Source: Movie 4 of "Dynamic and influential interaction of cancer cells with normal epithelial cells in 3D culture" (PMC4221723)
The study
The authors grow human breast cancer cells (MDA-MB-231) together with non-cancerous dog kidney epithelial cells (MDCK) inside a basement-membrane gel (Geltrex), and film them live. In such 3D gels MDCK cells form spheres whose basal side faces outwards; MDA-MB-231 cells can be single (round or spindle-shaped) or in aggregates.

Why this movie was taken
It is one of several time-lapse films of the untreated co-culture. Green is GFP in MDA-MB-231 cells; red is mCherry-CAAX (a membrane-targeted tag) in MDCK cells. Single panel, spinning-disc confocal, one time point every 20 min, 21 Z-planes 4 µm apart (80 µm in total), deconvolved to reduce background. The printed clock (h:min:s) runs from 0:00:00 to 16:40:00. Scale bar 100 µm. Cultures were grown for 7-12 days; the exact age and cell ratio of this one are not stated (most co-cultures were 5 MDA-MB-231 to 1 MDCK). Whether the view is a projection or one plane is not stated.

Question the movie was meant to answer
How do the green and red cells move, change shape and position relative to each other over time?

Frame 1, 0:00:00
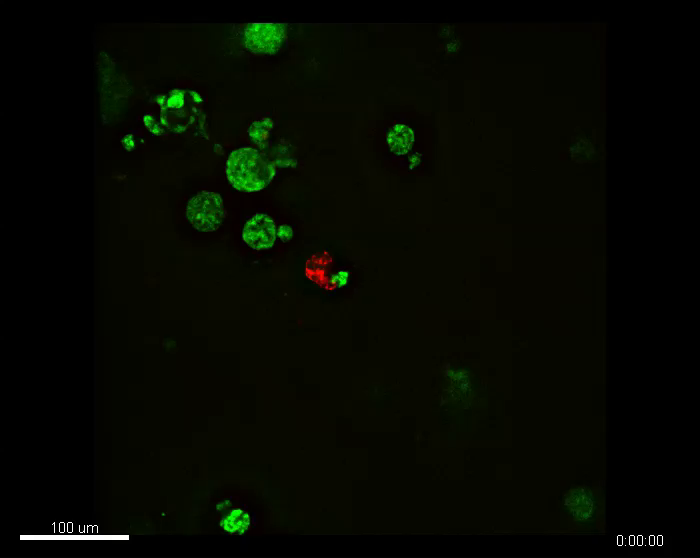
Two cell types with opposite habits share a basement-membrane gel here. MDCK cells are epithelial: held together by E-cadherin junctions and polarised by matrix contact, they normally build cohesive spheres, basal side outward, often around a lumen. MDA-MB-231 cells are mesenchymal-like, with little or no E-cadherin; in other 3D work they adhere loosely and migrate singly, by rounded, blebbing or elongated, protrusive modes. The film asks whether the cancer cells move past, attach to or disturb the epithelial structure, and whether it moves in response.

At the start, the cancer cells greatly outnumber the epithelium. GFP marks many separate rounded bodies, some about 15 µm across, as expected for single cells, others 30-45 µm, which are probably compact aggregates or enlarged cells; cytoplasmic GFP does not show cell borders. Several carry smaller cells or lobes at their edge, and one group of bright, irregular pieces surrounds a dim round centre, perhaps a loose aggregate or a dying one. Few are spindle-shaped, so most are not visibly elongated for invasion.

The single mCherry-CAAX-labelled MDCK cluster, roughly 35 µm long, is probably only a few cells and shows no clear lumen. A small MDA-MB-231 cell already abuts its indented side, though overlap in depth could mimic contact.

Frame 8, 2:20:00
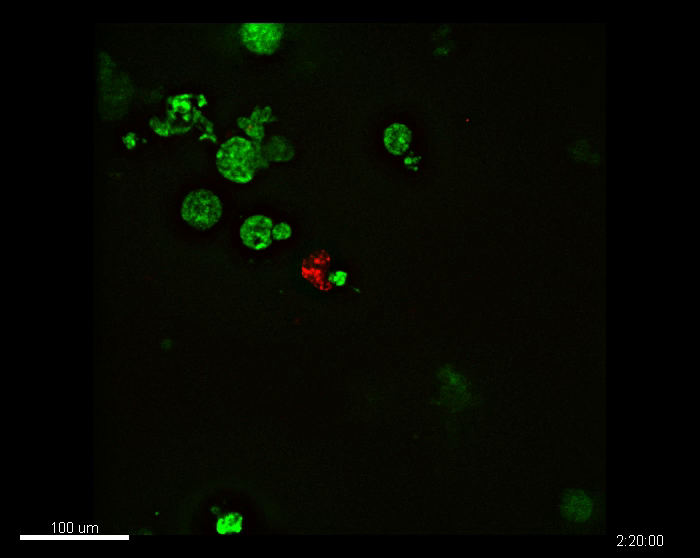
The cancer cells are remodelling their edges far more than they travel. From the loose group, an MDA-MB-231 cell extends a slender process about 20 µm toward the neighbouring large sphere. It reaches or nearly reaches the sphere by about 1:20, then shortens and ends in a forked tip. This is probably actin-driven probing of the gel and weakens my suggestion that the group was dying. The sphere shifts roughly 9 µm, mostly after that contact and between the directions of the process and of its own lobed neighbours, while the brightest cells of the loose group shift about 8 µm toward the sphere, both beyond the slight drift shared by the field. Two bodies approaching each other is what traction through contact or matrix would do, though each could also move by its own cells' activity. The small cells on the sphere's far side also send out and reshape lobes, while most isolated round bodies stay put.

The MDCK cluster keeps its shape and place. The MDA-MB-231 cell in its indentation stays too, but extends thin, changing processes into the gel, away from the epithelium. Sustained proximity fits adhesion, though confinement by the gel could also hold it there; I see no invasion of the cluster.

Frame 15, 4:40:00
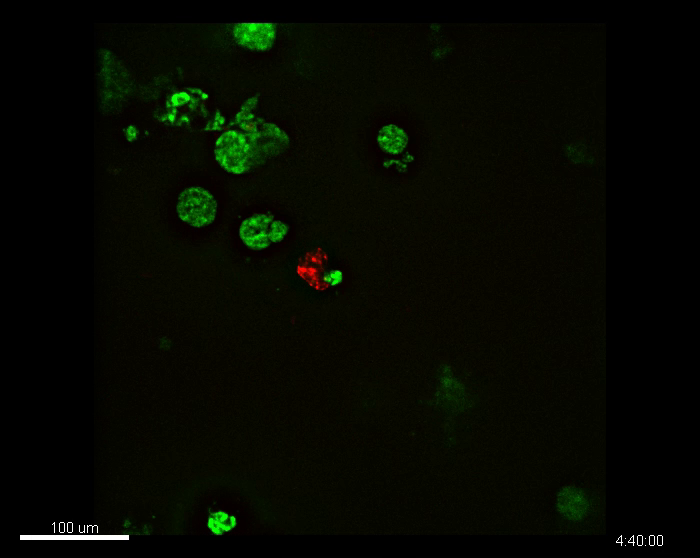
The MDA-MB-231 bodies are now drawing together, while the MDCK cluster stays intact. The large sphere and its dimmer neighbour, joined only at a narrow zone at 2:20, share a broad contact by 4:40, and a rounded body closes the gap to its smaller partner, whose edge presses into it. Internal boundaries remain visible in both, so I read this as compaction of aggregates rather than cell fusion. With little E-cadherin, these cells probably use other adhesions, shared matrix and actomyosin pull; movement in depth could contribute to the apparent overlap.

The sphere also moves about 5 µm beyond the shared drift, mainly toward its lobed neighbours and little toward the loose group. A fragment or process of that group nevertheless reaches this assembly, consistent with continued traction. Beside the isolated sphere, small cells spread late into a branched strand beneath it.

The MDA-MB-231 cell at the MDCK indentation keeps extending fine processes until about 4:20, then looks compact by 4:40. It still has not entered the cluster, suggesting stable contact rather than invasion.

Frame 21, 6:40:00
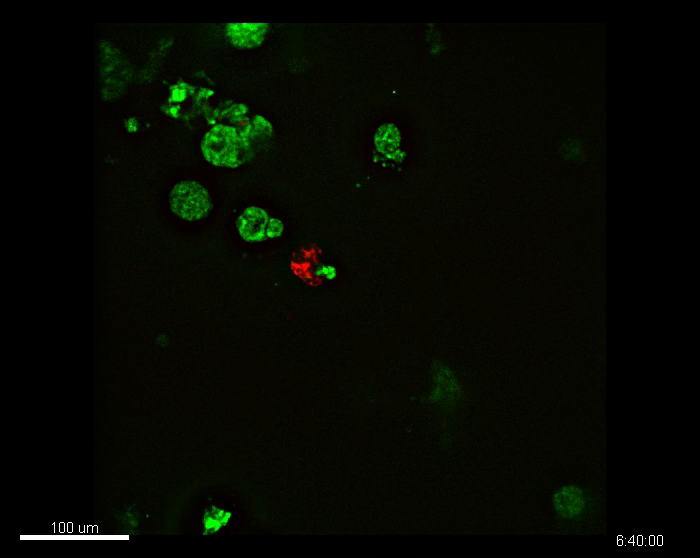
The MDA-MB-231 cells keep tightening one assembly, while contacts elsewhere loosen or turn over. The upright process beside the large sphere withdraws, and its lobed cells pack into a low bridge between the sphere and the loose group. The sphere moves about 5 µm beyond the shared drift, toward that group, with its dimmer neighbour following. This fits actomyosin pull through a connected aggregate. A small mCherry-channel patch stays with the lobed cells and now lies in the bridge. It is several times stronger than the mCherry-channel signal of GFP-bright cells nearby, so simple bleed-through is unlikely; it could be MDCK membrane or autofluorescent debris.

In the two-body pair, the partner rounds up by 6:20 behind a sharp boundary and a narrower contact, so my earlier reading of compaction there was wrong or the contact was temporary. Below the isolated sphere, the strand breaks into scattered spots by 5:20, then most regather against the sphere, perhaps as a beaded, retracting process or as cell fragments; one spot stays behind.

The MDCK cluster stays intact. Its MDA-MB-231 neighbour pushes a short, fluctuating lobe into the indentation, which is probing rather than clear invasion.

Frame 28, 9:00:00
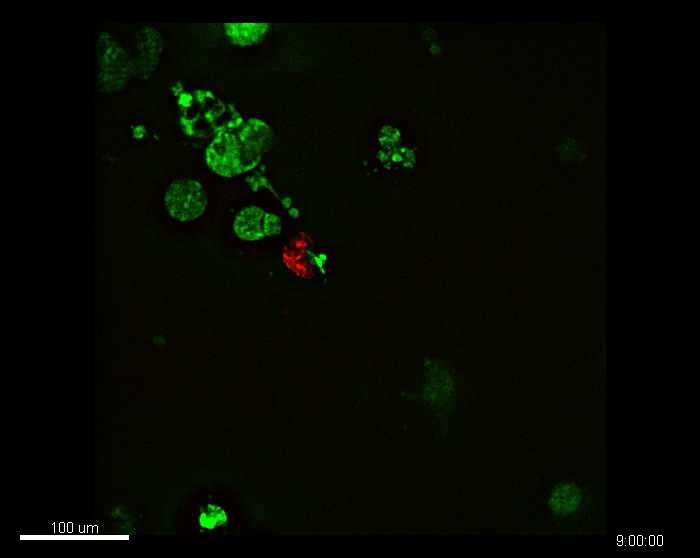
An MDA-MB-231 cell is probably leaving the large assembly, tip first, as the assembly itself changes direction. A knob emerges from the assembly's edge by 7:20 and becomes a beaded strand aimed at the MDCK cluster, its tip advancing roughly 30 µm/h. A lobed mass appears at the base from 8:40, and by 9:00 it lies outside the sphere. This fits elongated migration, with the leading process anchoring in the gel and actomyosin drawing the body after it, though the cell could have come from another depth. The tip stops about 15 µm short of the epithelium.

The large sphere, which had been moving away, now moves about 12 µm toward the epithelium beyond the shared drift. The loose group follows by a similar distance and packs against it as a rim around dim cavities. From about 8:00 the MDCK cluster, still intact, moves some 7 µm toward the approaching tip, and its attached cancer cell moves with it. Because the tip has not arrived, a direct pull on the cluster is unlikely; matrix pulling or the cluster's own motility could explain this, and the direction alone does not prove attraction.

The isolated sphere's main body shrinks as lobes beside it enlarge, so cells or cytoplasm are probably moving outward. The two-body pair broadens its contact again, supporting reversible adhesion.

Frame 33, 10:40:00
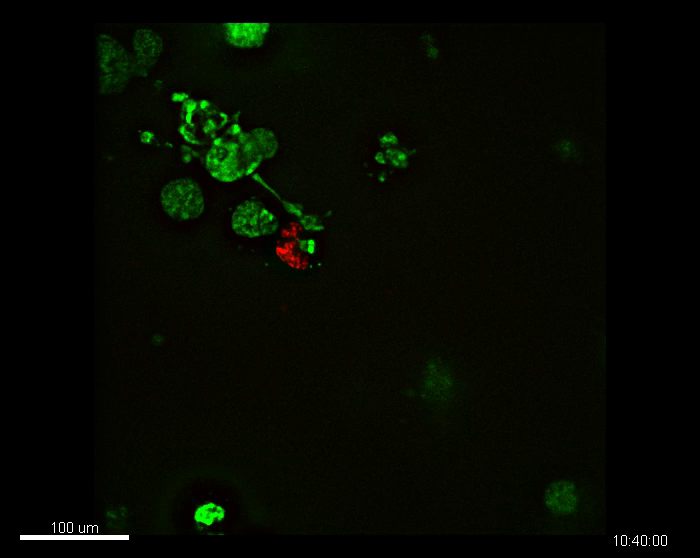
The emigrating MDA-MB-231 cell now reaches the epithelium and draws its body forward, supporting elongated migration. By 9:20 its tip comes up to the MDCK edge, then slides along that edge instead of entering. At 9:20-9:40 it is a thick, continuous strand; from 10:00 most of its cytoplasm lies at the front, with a thin tail still reaching the large sphere. Its front then forks and points past the cluster, into the gel.

The sphere and MDCK cluster each move about 6-8 µm toward one another beyond the shared drift. This is what a contractile cell anchored at both ends would do, but both were already moving before the strand bridged them, so it cannot be the whole cause; matrix pulling or self-propulsion remains possible.

The cluster stays cohesive but curves more deeply around its resident MDA-MB-231 cell, which shortens into the notch and leaves small spots outside. Contraction and adhesion probably explain this better than invasion.

The two-body pair packs into a rounder outline, still with an internal boundary. The isolated sphere's main body keeps shrinking, and a process it extends at 10:20 is short-lived.

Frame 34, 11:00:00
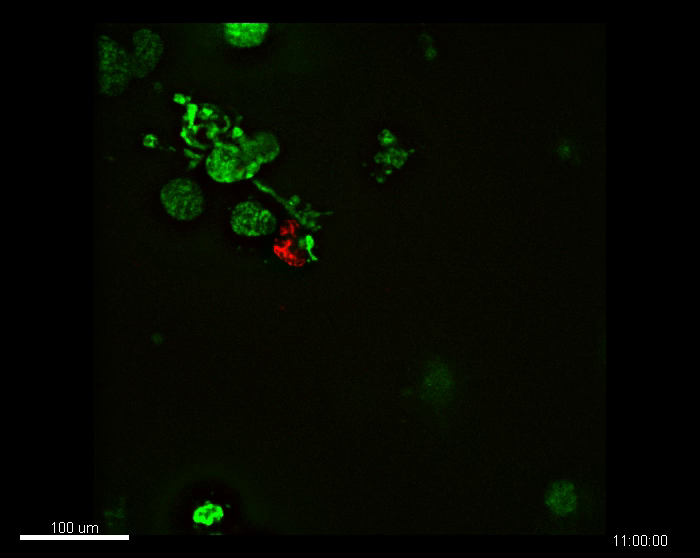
The emigrant MDA-MB-231 cell is now branching beside the epithelium rather than travelling on. Its front breaks into several lobes, a rounded bud appears on the side away from the MDCK cells, and a thin process runs into the gel, but its outermost tip gains no ground. The strand to the large sphere persists and thickens near the sphere, so the rear has not released and cytoplasm may be redistributing. Actin-driven probing would explain this pause.

The resident MDA-MB-231 cell switches from compact to polarised: within 20 minutes it has a process about 15 µm long, ending in a forked foot near where the outer spots lay. Those spots may therefore have been parts of a fine, still-attached process rather than remnants left behind.

The MDCK cluster stays cohesive and shifts about 3 µm toward the two-body pair and the sphere, while the sphere stays put. Pull by the resident's new process alone would not explain that direction; tension along the emigrant might.

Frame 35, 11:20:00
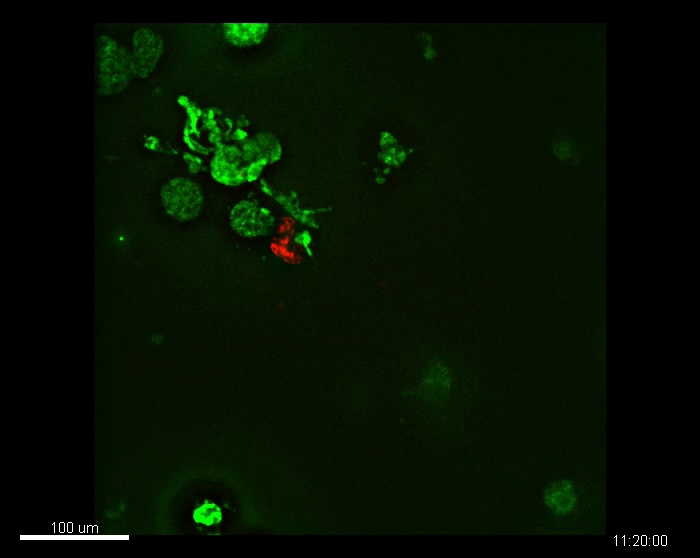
The bridge formed by the emigrant MDA-MB-231 cell now shortens and thickens, suggesting contraction rather than further advance. Its rear end shifts about 6-8 µm toward the epithelium and the strand broadens, while the front tip gains no ground. The large sphere moves about 3-5 µm toward the MDCK cluster, which shifts about 3 µm, partly back toward it and partly toward the two-body pair, although the neighbouring solitary round body stays still. Opposed movement supports actomyosin tension along the emigrant, but a narrow gap at its rear makes attachment to the sphere uncertain; matrix could carry the force.

The resident MDA-MB-231 cell moves with the MDCK cluster. It loses the forked foot but keeps most of its process, so its polarised shape persists while the tip lets go or is remodelled. The cluster remains intact.

In the loose group, an outlying knob now joins the rim through a continuous strand, and lobes of the isolated sphere pack together, consistent with renewed contact. The whole field is brighter, so intensity says nothing about GFP expression.

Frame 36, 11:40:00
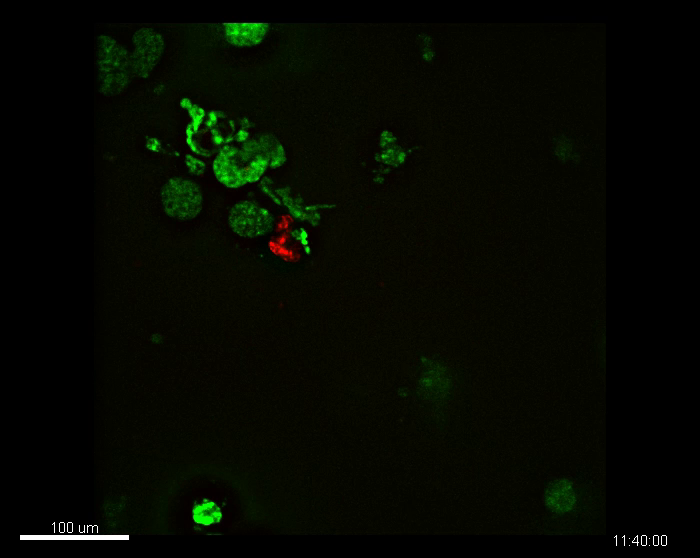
The large MDA-MB-231 assembly keeps moving as one body toward the epithelium, which supports tension transmitted through linked cells. The sphere, the dimmer neighbour and the loose group, with its outlying knob, all shift about 3 µm the same way, while the nearby solitary round bodies barely move. The emigrant's rear still lies beside the sphere and now looks broader and split, but I cannot see continuous contact, so the pull may pass through matrix. The emigrant's body gains little ground, although its thin front process lengthens by about 4 µm into the gel, past the MDCK cells.

Within the sphere, the sharp-edged lobe facing the emigrant loses its boundary and the outline smooths. A cell has probably repacked there or moved in depth; fusion is not shown.

The MDCK cluster stays cohesive and moves only 1-2 µm, too little to confirm a reciprocal pull. Its resident cancer cell does not shorten: its bright part narrows into a beaded column about 25 µm long beside a dimmer rounded part in the notch, so it stays polarised, still without entering the epithelium.

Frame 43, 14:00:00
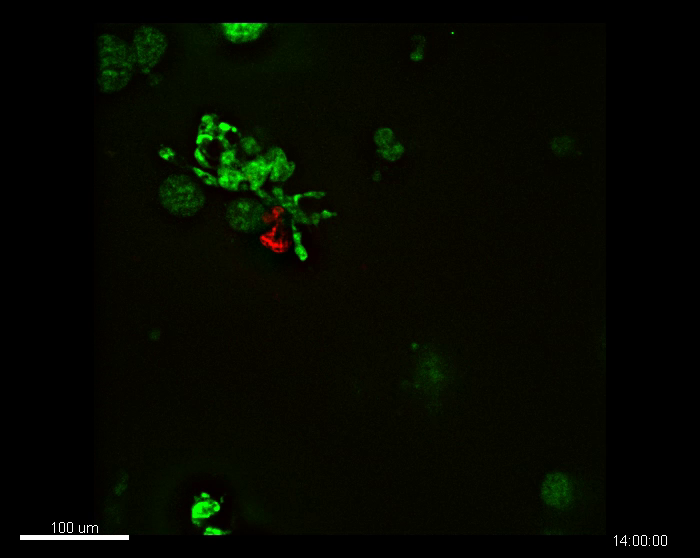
The MDA-MB-231 assembly loses its smooth outline and resolves into separate lobes as it closes on the epithelium. A cleft opens in the large sphere by 12:00, then the sphere separates into distinct lobes as its dimmer neighbour moves roughly 20 µm toward the emigrant, beyond shared drift. The lobes support an aggregate of separate cells over fusion. The loose group and its outlying knob follow, by about 15 µm or more, consistent with actomyosin pulling through adhesions.

The emigrant renews its branching: by 14:00 two long arms reach into the gel past the MDCK cells, while its rear runs up to the assembly.

The resident MDA-MB-231 cell lengthens along the MDCK edge to about 30 µm by 12:00, shortens to about 20 µm near 13:00, and is again over 30 µm by 14:00, ending in a thick bulb into which cytoplasm has probably flowed. It is cycling rather than committing to leave. Its inner end meets the emigrant, though overlap in depth is possible.

The MDCK cluster stays cohesive but shifts about 8 µm away from these branches, its narrow end overlapping the adjacent round body of the two-body pair. That body has faded to about half its starting signal while a distant one has not, so it is probably moving in depth and the overlap need not be contact. Pushing or the cluster's own motility could explain its shift; simple pull from the emigrant's outer arms would not.

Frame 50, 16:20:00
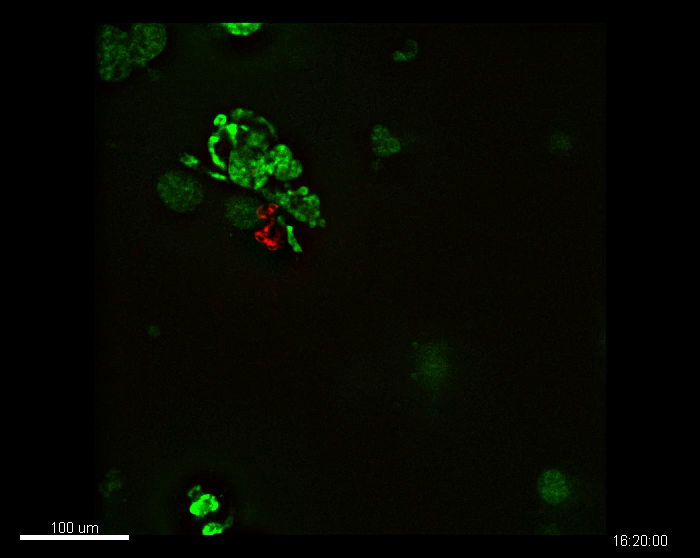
The MDA-MB-231 assembly is compacting again as its rear catches up: the outlying knob moves about 20 µm and the loose group's rim about 12 µm toward the emigrant, beyond shared drift, while solitary round bodies stay put. From about 14:40 pieces of thin cells appear over the far side and join into an arch, and the central lobes pack into a rounder mass. Continued actomyosin tension through linked cells would explain this.

The emigrant draws its two long arms back into a lobed, knobbed body by 15:20 and stays beside the epithelium, so those arms were probes that never led to forward migration.

The resident MDA-MB-231 cell also retracts its bulb by 15:20, then re-extends as a narrow spindle along the MDCK edge, no longer visibly joined to the emigrant. From 14:40 a small GFP-bearing piece, from one of these two cells, sits against the neck of the MDCK cluster; I do not see it pass through.

The MDCK cluster moves only about 4 µm and remains cohesive. Its mCherry-CAAX outlines surround dark interiors that last through the interval. The largest lies where the indentation was, with a strong wall on one side and only a faint one toward the resident, so it could be the notch closing over, a cell body or a small lumen.

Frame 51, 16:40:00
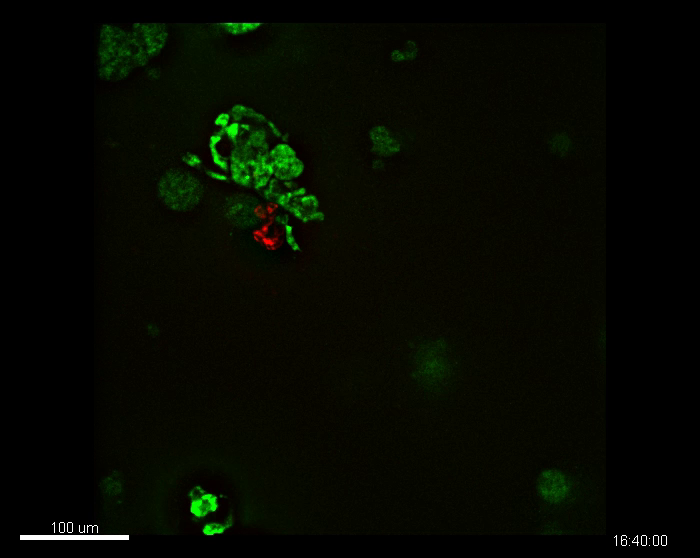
The MDA-MB-231 cells spend this last interval changing shape rather than travelling. Within the assembly, the thin arching cells become more continuous and spread roughly 10 µm farther along the far side, while the two lobes facing the emigrant pack into a rounder body, still with a boundary against the central mass. This fits adhesion and cortical tension rounding up linked cells, without evidence of fusion.

The emigrant draws in its knobs and narrows, leaving one blunt process at a front that gains no ground. The resident stays a narrow spindle along the MDCK edge and remains outside.

The MDCK cluster holds its place as two lobes joined by a narrow neck. Its mCherry-CAAX outlines shift slightly, but the dark interiors persist, including the large one in the former indentation. A stable space fits an enclosed notch, a cell body or a small lumen; with no polarity marker and only a faint wall on the resident's side, I cannot choose.

Over the film, then, the cancer cells approach, probe and lodge beside the epithelium, but I see no clear invasion or dispersal of the cluster.

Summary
Loosely adherent MDA-MB-231 cells and a cohesive MDCK cluster share a gel through which adhesions and actomyosin can probably transmit force. Until 6:40, the cancer cells mostly probe and regroup: beyond shared drift, the large sphere moves about 13 µm toward its lobed neighbours and the loose group, which moves roughly 12-18 µm toward it, forming one assembly. The MDCK cluster barely moves.

From 7:20 an emigrant cancer cell extends toward the epithelium, reaching its edge at 9:20. It draws its body forward by 10:40, then branches without advancing. The sphere reverses direction, moving roughly 25 µm toward the epithelium between 6:40 and 11:40, and the loose group follows, travelling some 70 µm over the film. The MDCK cluster moves about 32 µm, nearly all after 7:40, roughly toward the assembly and the two-body pair.

By 14:00 the assembly is lobed and the emigrant has two long arms; these retract by 15:20 and the assembly compacts by 16:40. The resident cancer cell repeatedly extends and shortens at the MDCK edge. The cluster narrows into two joined lobes but remains cohesive.

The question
The movie answers this partly. It clearly shows cancer cells that change shape repeatedly, with some travelling: the frames from 7:20 to 10:40 show elongated migration, and 11:00-16:40 show branching and retraction without further advance. The large sphere and MDCK cluster start about 110 µm apart between centres; the assembly that contains the sphere ends about 65 µm from the cluster. The resident cancer cell stays beside the MDCK cells, which shift and deform together. I see no clear invasion or dispersal. Contact, entry and movement in depth remain uncertain because the view may be one plane or a projection; the two-body pair fades to about a third of its signal while a distant body does not, so some bodies probably move in depth. One MDCK cluster cannot show whether this behaviour is typical, and no MDCK-only film is available to show how far a cluster wanders alone. In another co-culture film of the study an MDCK sphere also moves to a stream of cancer cells; in a film of cancer cells alone, cells leave aggregates too, so emigration does not need the epithelium.

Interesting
The sphere's reversal and the MDCK movement coincide with the emigrant's extension, while the two-body pair beside its path follows only drift in this view. Both movements begin before the emigrant touches the epithelium, so direct pull along it cannot explain their start. Local matrix pulling, later joined by tension through linked cells, fits better than bulk gel flow. In other work MDA-MB-231 spheroids draw surrounding matrix landmarks inward over hundreds of micrometres (PMC13768457). I am moderately confident in the movements, less so in the cause. Gel-embedded beads, laser cutting of the strand and blebbistatin would test it.

A small mCherry-channel patch stays with the lobed cancer cells from 0:00 to about 7:20, fades, and a similar patch lies inside the assembly from about 11:20 to the end. It is far stronger there than in equally GFP-bright cells, so bleed-through is unlikely. It could be MDCK membrane taken up by cancer cells, as the authors suggest for small mCherry-labelled bodies in another film, or autofluorescent debris; confidence is low. GFP-only controls and high-resolution Z-stacks would help.

Thin cancer cells surround dark cavities at 11:00-16:40. They could be enclosing matrix, unlabelled or dead cells, or fluid. I am fairly sure of the arrangement in this view, unsure of the contents. A death dye, a membrane dye and labelled laminin, viewed in 3D, would distinguish these.

